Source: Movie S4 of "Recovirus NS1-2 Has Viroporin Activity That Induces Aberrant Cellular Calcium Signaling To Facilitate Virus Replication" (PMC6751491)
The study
The authors use Tulane virus (TV), a rhesus enteric calicivirus, to study calcium in infected cells, and test whether its nonstructural protein NS1-2 acts as a viroporin (a viral ion channel).

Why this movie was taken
It tests single viral proteins without infection. LLC-MK2 monkey kidney cells stably expressing the cytosolic calcium sensor GCaMP6s (green, brighter when calcium rises) were transiently transfected with red fluorescent protein (RFP)-tagged viral proteins; red marks cells expressing the tagged protein. Three panels, labelled: left, TV NS1-2; middle, rotavirus (RV) NSP4; right, enterovirus (EV) 2B. The last two are viroporins used as comparison proteins. No RFP-only control is shown. Live epifluorescence, 20x objective; the methods give 1 or 2 images per minute, but the interval between movie frames is not stated. The printed clock runs from 00 to 16 hours; imaging is said to begin 8 h after transfection, but what clock zero refers to is not stated. Scale bars 25 µm.

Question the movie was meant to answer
How does the green calcium signal behave over time in cells with and without red protein, and how do the three panels compare?

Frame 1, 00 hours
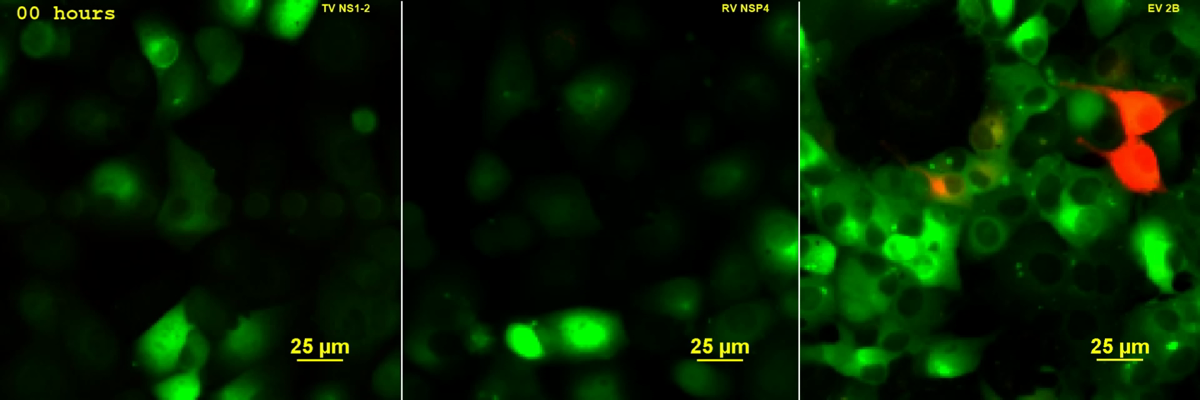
These LLC-MK2 monkey kidney epithelial cells normally hold cytosolic calcium near 100 nM, thousands of times below the level outside. Pumps push calcium out across the plasma membrane and into the ER, and brief channel openings let it back as signals. GCaMP6s reports that cytosolic pool. In other work, rotavirus NSP4 makes the ER leaky and so opens store-operated entry at the cell surface (PMC10790754), and 2B of several enteroviruses lowers both ER and Golgi calcium while more enters from outside (PMC6630369). The experiment asks whether Tulane virus NS1-2, made alone, also disturbs calcium.

At clock zero, expression has barely begun in two panels: the NS1-2 cells show no clear RFP, and the NSP4 cells at most a trace. Two neighbouring EV 2B cells are already full of RFP, and a few others carry less alongside GCaMP6s. The sensor sits mainly in the cytoplasm, leaving many nuclei dark.

GCaMP6s brightness already varies widely among cells lacking visible RFP, probably from uneven sensor expression as well as calcium, so one frame cannot separate them. The EV 2B field is also more crowded and brighter overall, so changes within each cell over time will be more informative than brightness between panels.

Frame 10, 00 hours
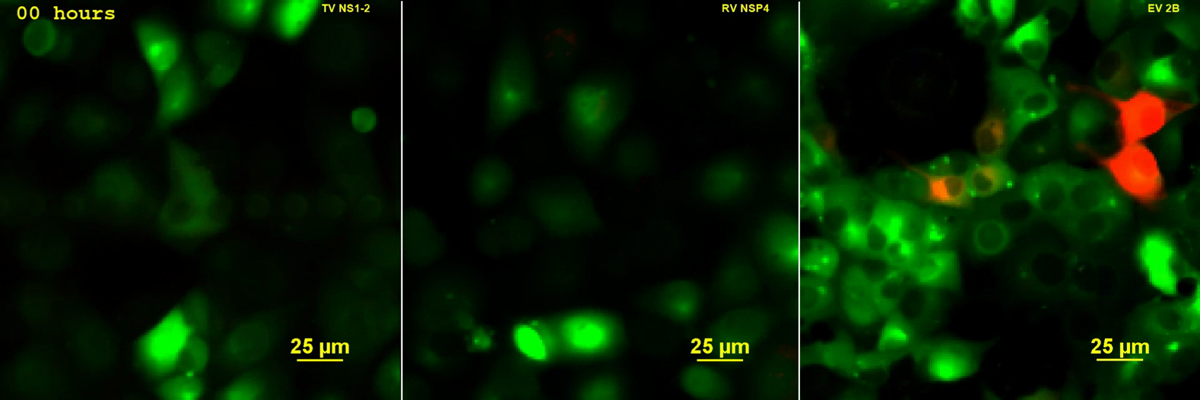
Cells without visible RFP are already raising and clearing cytosolic calcium on their own. Beside the RFP-filled EV 2B pair, a rounded cell loses most of its GCaMP6s signal from one image to the next and later partly regains it, while a cell just above the pair brightens and one below dims. In the NS1-2 field, a cell with a crescent of sensor around its nucleus brightens by about half and then falls to under a third of that peak as two adjoining cells brighten; two NSP4-field cells brighten modestly.

The movie shows about three images per clock hour, so roughly 20 minutes pass between them, and spikes lasting seconds to minutes can be missed. Neighbours moving in opposite directions still argues against a shift in illumination, and such large swings within 20 minutes are too fast for sensor synthesis or loss. So part of the earlier cell-to-cell variation was indeed calcium. Probably the ER releases calcium through IP3 receptors and pumps then remove it, though viral protein below RFP detection cannot be excluded.

RFP barely changes, and the two strongest 2B cells give only weak GCaMP6s signal, so neither holds a large rise here. This spontaneous activity is the background any viroporin effect must exceed.

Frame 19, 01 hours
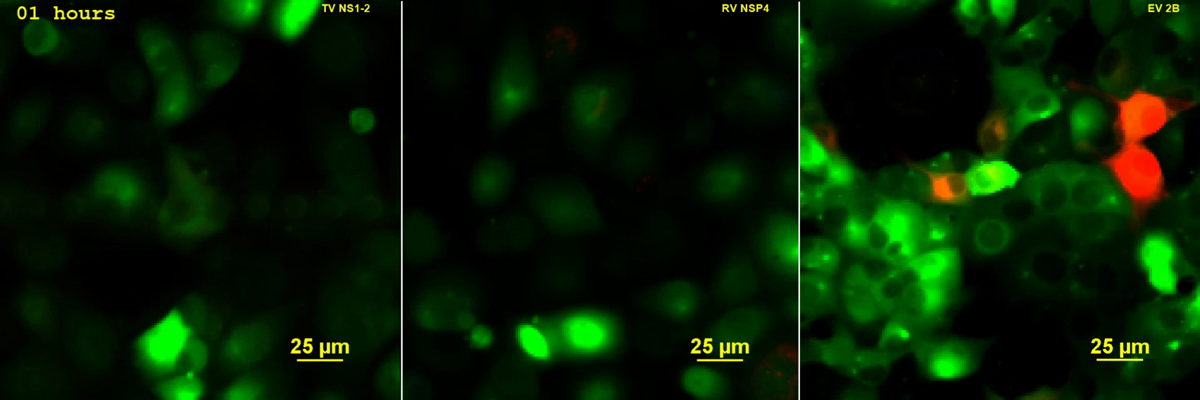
One EV 2B cell with modest RFP has now raised cytosolic calcium strongly: GCaMP6s more than doubles throughout the cell beside the more strongly RFP-positive one. This is a single image, so it does not show how long the rise lasts. Leakage of ER or Golgi calcium through 2B, perhaps with entry from outside, would fit, but its redder neighbour shows no such rise, so RFP level alone does not predict calcium. Cells without visible RFP in the clump below also brighten, while one above the RFP-filled pair loses its earlier rise. The lower cell of that pair has become rounder.

In the NSP4 field, RFP strengthens in a few grainy patches, probably protein on internal membranes, without a matching GCaMP6s rise. In the NS1-2 field, still without clear RFP, one cell fades and the crescent cell brightens again.

The changes reach all three separate fields together only because a new image replaces one taken about 20 minutes earlier, so neither their onset speed nor their synchrony can be read as cell-to-cell signalling.

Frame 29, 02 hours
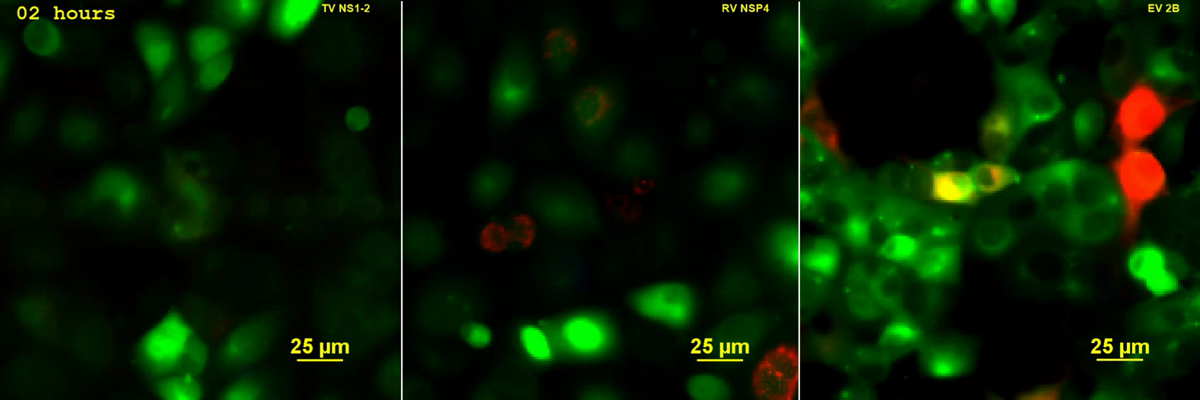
Two neighbouring EV 2B cells now both show calcium disturbance. The one with modest RFP clears its rise, raises calcium again and largely clears it by the end, so its pumps still work against a recurring release or entry. Its redder neighbour, silent before, gains a GCaMP6s rise that is still present in the next image while the other falls. RFP-rich cells can respond too, only later. 2B leak from ER or Golgi could drive both, but RFP-negative cells in the clump below also rise and fall, so 2B is not shown to be the cause.

NSP4 accumulates in several more cells, as grainy rings around darker centres, consistent with its known ER residence. The uppermost of them raises GCaMP6s about fivefold, then loses nearly half of that over the next 40 minutes: the first clear rise in an NSP4-expressing cell. The others stay low, while an RFP-negative cell brightens clearly, so this rise is not yet specific.

NS1-2-field cells, with RFP at most a trace, still show background activity: two upper cells brighten as a lower one rises and fades.

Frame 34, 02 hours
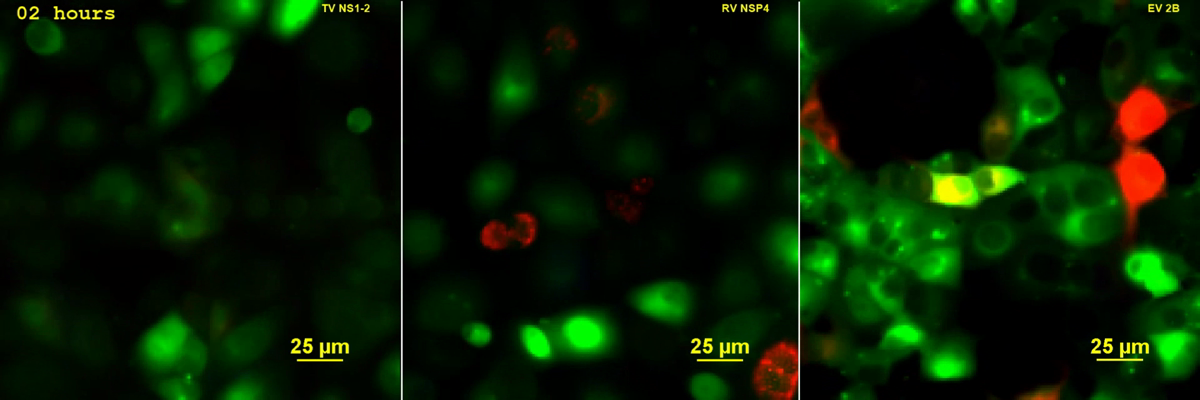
The two neighbouring 2B-expressing cells are again raising cytosolic calcium. GCaMP6s flares once more in the modest-RFP cell, which had nearly cleared its last rise, while its redder neighbour stays high and brightens a little. Repeated rises in the first and elevation in every image of the second fit leaky stores, perhaps with entry from outside, working against functioning pumps. But RFP-negative cells respond too: one in the group beside the RFP-filled pair brightens alongside its dark nucleus as the cell above it dims, and another at the field's lower edge flares strongly.

NSP4 accumulates further in the touching pair of cells without a visible GCaMP6s rise, and the ringed cell above them loses GCaMP6s signal.

In the NS1-2 field, two cells carrying a first trace of RFP respond: one at the lower right more than doubles its GCaMP6s signal and one at the lower left gains about 40 per cent, while RFP-negative cells including the crescent cell dim. The first rises in NS1-2-positive cells therefore come at very low expression.

All this appears in one step because a single new image covers about 20 minutes; it is not a shared calcium signal.

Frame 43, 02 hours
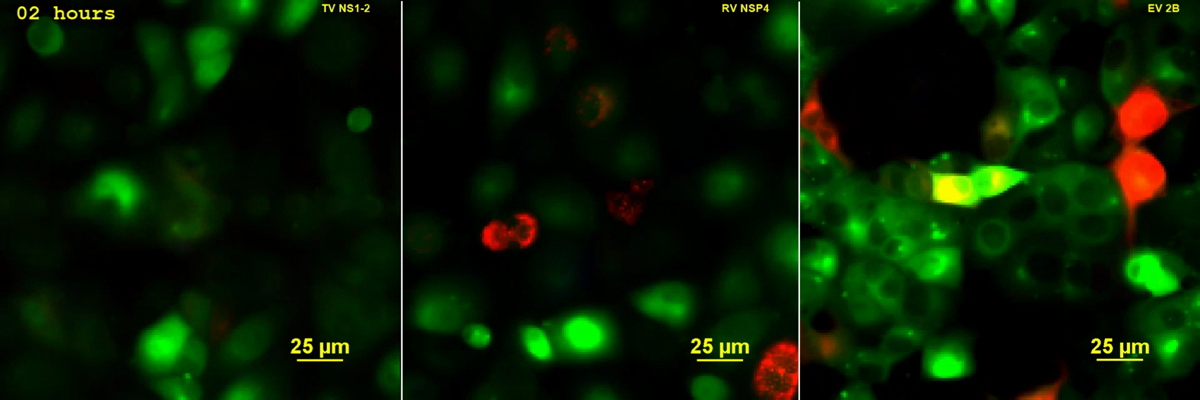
The modest-RFP 2B cell has pushed its calcium higher still instead of clearing it: GCaMP6s now fills the cell, including the nuclear region that was dark. Calcium probably reaches sensor inside the nucleus through its pores, though blur from cytoplasm above and below could contribute. Its redder neighbour stays high, so both cells now hold a raised level, as expected if leak or entry outpaces the pumps, although repeated spikes caught at 20-minute intervals would look the same.

RFP-negative cells give a useful contrast. The cell beside the RFP-filled pair has cleared its rise, as has one at the lower edge of the clump, while another beside the pair's upper cell brightens.

In the NS1-2 field, the crescent cell, without clear RFP, flares nearly fourfold around its nucleus as one at the upper edge dims, so this is still background activity. NSP4 strengthens in the touching pair without a visible calcium rise, while an RFP-negative cell brightens below.

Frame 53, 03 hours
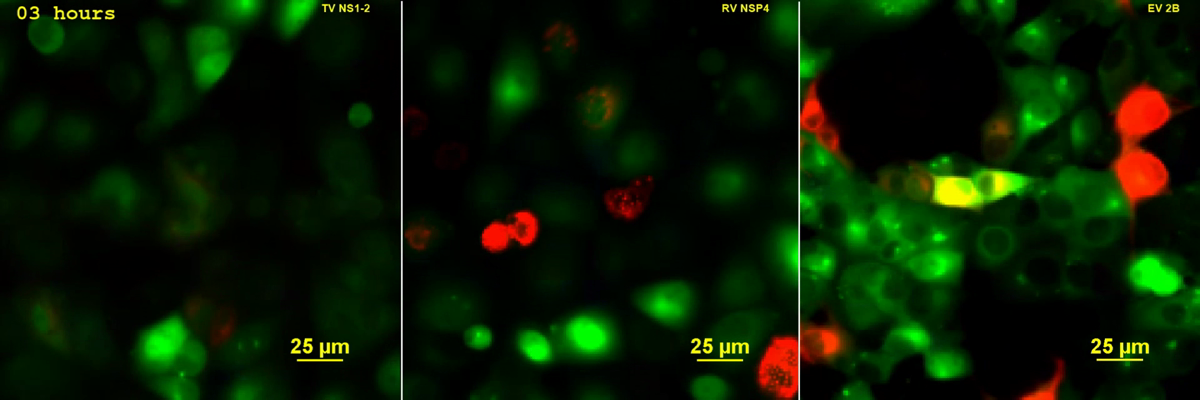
The modest-RFP 2B cell clears much of its calcium rise, its nuclear region going dark again, then partly raises calcium once more. Its pumps therefore still work against recurring release or entry. Its clearing exposes 2B concentrated beside the nucleus, consistent with Golgi or ER membranes. The redder neighbour is high in every image, as expected if leak outpaces removal. By contrast, an RFP-negative cell above this pair and another in the clump each flare and clear within about 20 minutes. A cell at the clump's lower left accumulates more 2B.

NSP4 now accompanies a clear rise in the touching pair: the left cell raises GCaMP6s about fivefold, keeps some of it 20 minutes later, and is back at its starting level by the end, although its RFP is then at its strongest. The pumps, not masking by RFP, ended that rise. The ringed cell above almost triples its GCaMP6s signal and loses part of it. Faint RFP appears in new cells.

NS1-2 is now becoming visible in two lower cells without a clear flare, while the RFP-negative crescent cell clears its calcium. Beside them an RFP-negative cell shows two paired bright spots, probably spindle poles of a cell entering division.

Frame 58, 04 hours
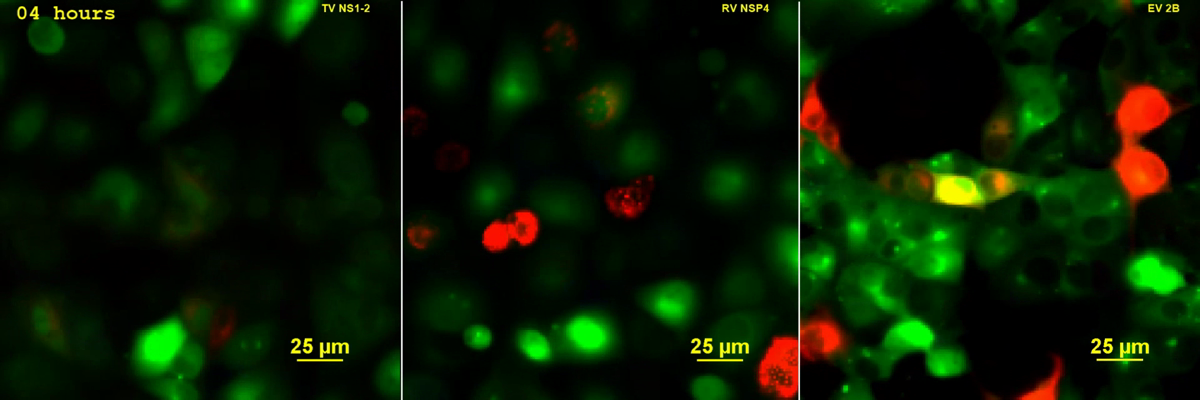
The modest-RFP 2B cell has again cleared most of its calcium. Its GCaMP6s signal collapses, leaving a compact patch of 2B beside the nucleus, while its redder neighbour stays high. After several rises and recoveries, the modest cell's pumps evidently still cope. The neighbour's sustained elevation could reflect a larger 2B leak or continued entry, but two cells cannot establish a dose effect. An RFP-negative cell at the clump's lower edge flares throughout its body, and signal also strengthens in the cell adjoining it, so strong rises still do not require visible 2B.

In the NSP4 field, the ringed cell regains some GCaMP6s signal, continuing to fluctuate. RFP-negative cells brighten too, one just above the touching pair more than threefold, while another higher up dims, so the response is not yet specific.

NS1-2 strengthens in the lower right cell without a clear calcium flare; its already bright, RFP-negative neighbour brightens further. Both the 2B clump and the NS1-2 field now also contain an RFP-negative cell preparing to divide, one losing its ring-shaped nuclear outline and the other keeping its paired spots.

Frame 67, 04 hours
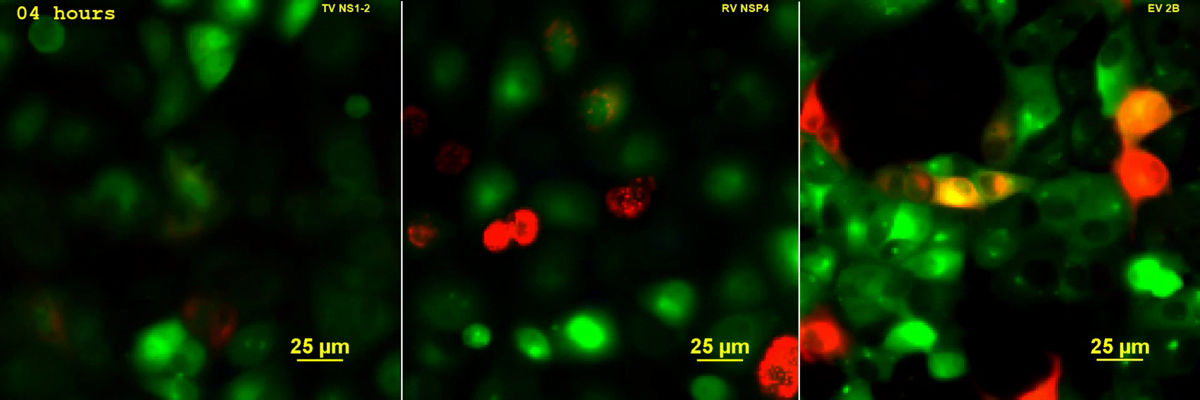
The redder 2B neighbour finally clears part of its long calcium rise: GCaMP6s falls and its nuclear region dims, so leak or entry had not permanently overwhelmed its pumps. The modest-RFP cell stays low, with 2B still beside its nucleus. Meanwhile the upper cell of the RFP-filled pair more than triples its GCaMP6s signal throughout its body while its partner does not, so even a cell full of 2B can show a readable rise. The RFP-negative cell touching it flares too, as does another in the clump, so 2B-driven release, a signal between neighbours and background activity all remain possible.

In the NS1-2 field, a centrally placed cell with faint RFP nearly doubles its GCaMP6s signal. The lower left NS1-2 cell dims, as does the bright RFP-negative cell. The uppermost NSP4 cell almost triples its signal; the touching pair shows no change.

One image about 20 minutes after the last carries all these changes, so the order among them is not recorded.

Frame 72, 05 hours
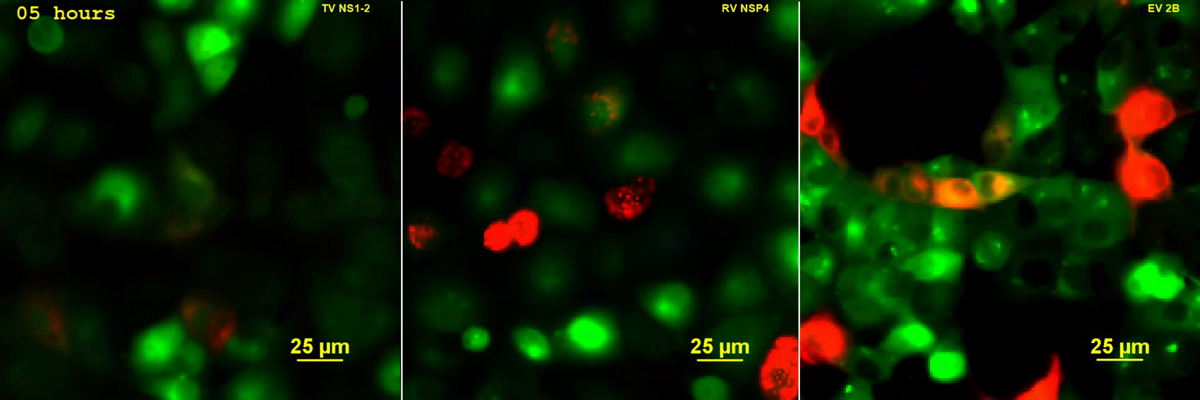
The cells expressing most 2B are now clearing calcium, so their pumps still recover from large rises. The upper cell of the RFP-filled pair loses its GCaMP6s signal in two steps and looks almost purely RFP again, and the RFP-negative cell touching it dims too. Their shared rise and fall would fit a signal between neighbours, but images 20 minutes apart cannot show which came first. The redder neighbour continues its slow recovery, while the modest-RFP cell stays low.

RFP-negative cells in the clump show brief release: one clears its strong flare as another brightens below it, then clears in turn, and a cell at the lower edge brightens last.

In the NS1-2 field, the central faint-RFP cell loses its modest rise, so that response was transient. The upper cell of the upper pair, with only a trace of NS1-2, then flares close to the top of the display range. RFP-negative cells, including the crescent cell, also flare, so NS1-2 does not yet stand out. Beside the dim lower right NS1-2 cell, the RFP-negative cell with paired spots changes shape and appears to begin separating in two.

In the NSP4 field the ringed cell rises and falls back, while the uppermost one falls and partly rises; the touching pair shows no change.

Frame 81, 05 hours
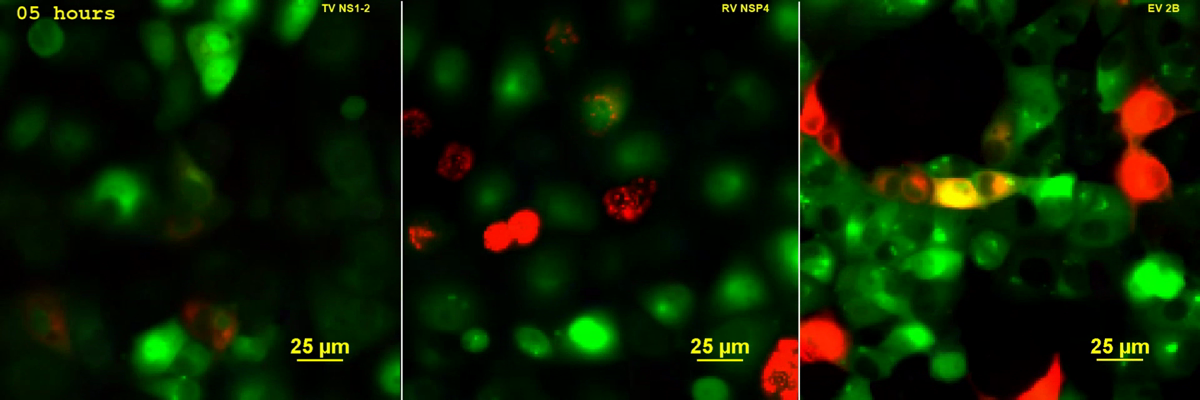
The redder 2B neighbour has abruptly reversed its recovery and raised calcium strongly again. GCaMP6s returns throughout its cytoplasm and over much of its nucleus, so this cell, like the modest-RFP one before it, can repeatedly load and clear calcium. Recurrent leak or entry against working pumps fits better than permanent store collapse. The modest-RFP cell stays low around its nuclear 2B patch, so the rise is not shared by that pair. Yet an RFP-negative cell just beyond it flares just as sharply, while another at the clump's lower edge clears its rise, so strong single rises still do not identify 2B.

In the NS1-2 field, the lower right NS1-2 cell triples its GCaMP6s signal, a rise of its own in its cytoplasm. In the upper pair, where NS1-2 is only just detectable, the upper cell falls slightly as the lower one brightens strongly. The crescent cell, without RFP, stays high.

NSP4 becomes more sharply grainy in several cells with little calcium response beyond a modest brightening of the ringed cell; an RFP-negative cell brightens more.

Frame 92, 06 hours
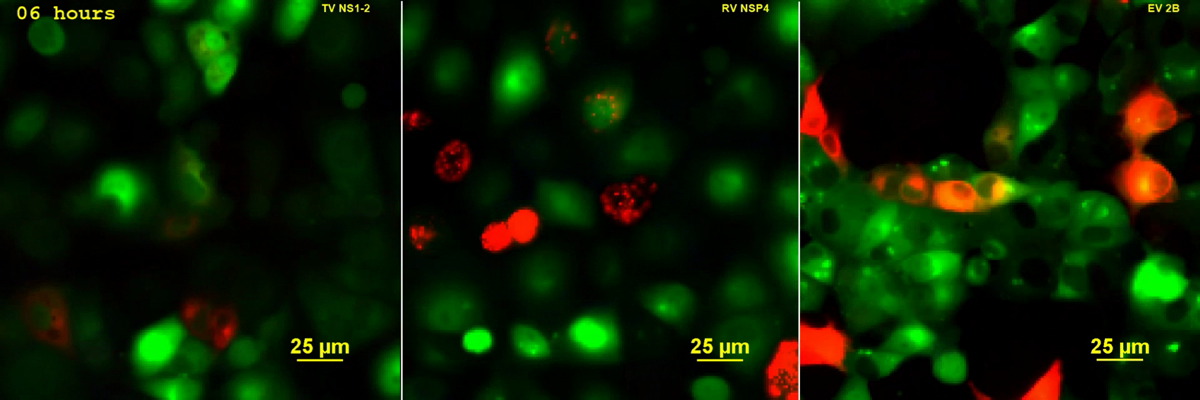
Two adjoining cells above the 2B-rich pair now raise and clear calcium one after the other. An RFP-negative cell flares to saturation; about 20 minutes later, as it fades slightly, its faintly 2B-positive neighbour brightens, then both largely recover. Signals through gap junctions or released nucleotides usually cross a cell boundary within seconds to a minute, so this lag suggests separate releases rather than one passing wave. The redder 2B neighbour again clears most of its rise, while the two RFP-filled cells gain modest GCaMP6s signal near their centres. High 2B thus still permits recovery and renewed elevation.

A rounded RFP-negative cell in the clump divides: a dark band flanked by two bright poles gives way to two small cells.

The lower right NS1-2 cell loses its rise as RFP strengthens, so it lasted less than about 40 minutes. In the upper pair, the upper cell's dimming makes its NS1-2 easier to see, and GCaMP6s then partly returns. The RFP-negative crescent cell also dips and recovers.

NSP4-positive cells show no clear rise, whereas three RFP-negative neighbours brighten, one strongly.

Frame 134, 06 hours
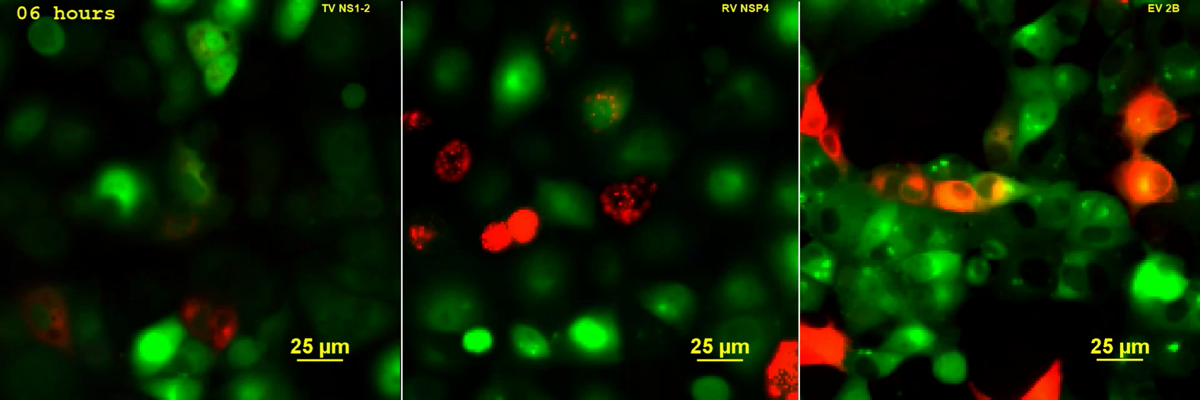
No cell visibly changes its calcium in any of the three fields: GCaMP6s brightness, RFP and cell outlines all stay the same, even in RFP-negative cells that have been flaring and clearing repeatedly. Living cells this active would hardly all pause at once, so the movie is probably holding nearly the same recorded moment. The stillness therefore cannot be read as calcium held high by leak, or as pumps and leak reaching balance.

The standing comparison is unchanged. Strongly NSP4-positive cells show grainy RFP with little readable GCaMP6s, and the NS1-2 cells with the clearest RFP also stay dim. The RFP-filled 2B pair keeps its modest central signal. Some of the brightest cells still lack visible viral protein, so none of the three proteins yet stands out from background activity.

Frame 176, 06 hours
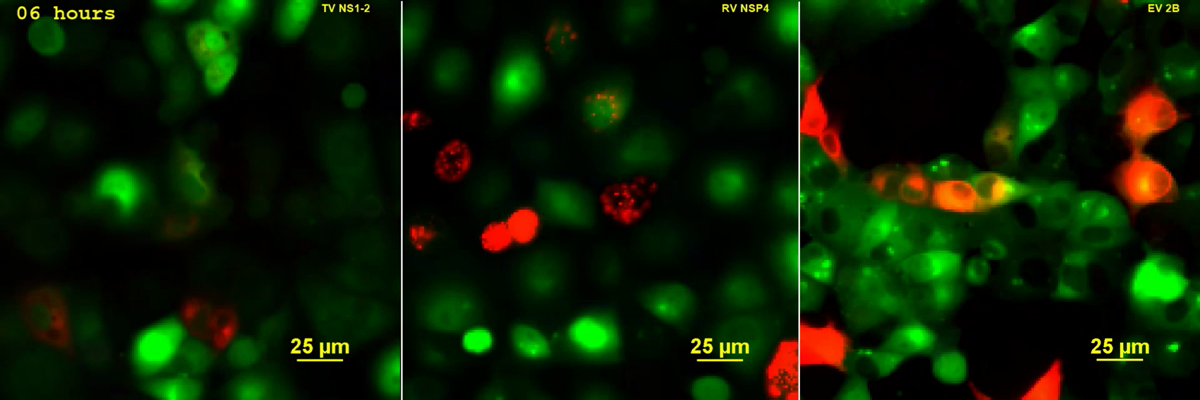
The cells again show no change in calcium, viral protein or shape in any of the three fields, which extends the previous stillness. Even RFP-negative cells that had been flaring and clearing stay fixed, so the movie is probably still holding the same recorded moment. This says nothing about how long any rise lasts.

The held view does show where the proteins sit. In the row of 2B-expressing cells above the clump, 2B outlines a nucleus and gathers in a patch beside it, as expected for ER, including the nuclear envelope, and Golgi membranes. NSP4 instead forms coarse grains in several cells, probably clustered ER-derived membrane, while the touching pair is filled with RFP. NS1-2 remains fainter and patchy. All three proteins could therefore be on internal calcium-storing membranes, but without an organelle marker this is inference, and location alone does not show that they leak calcium.

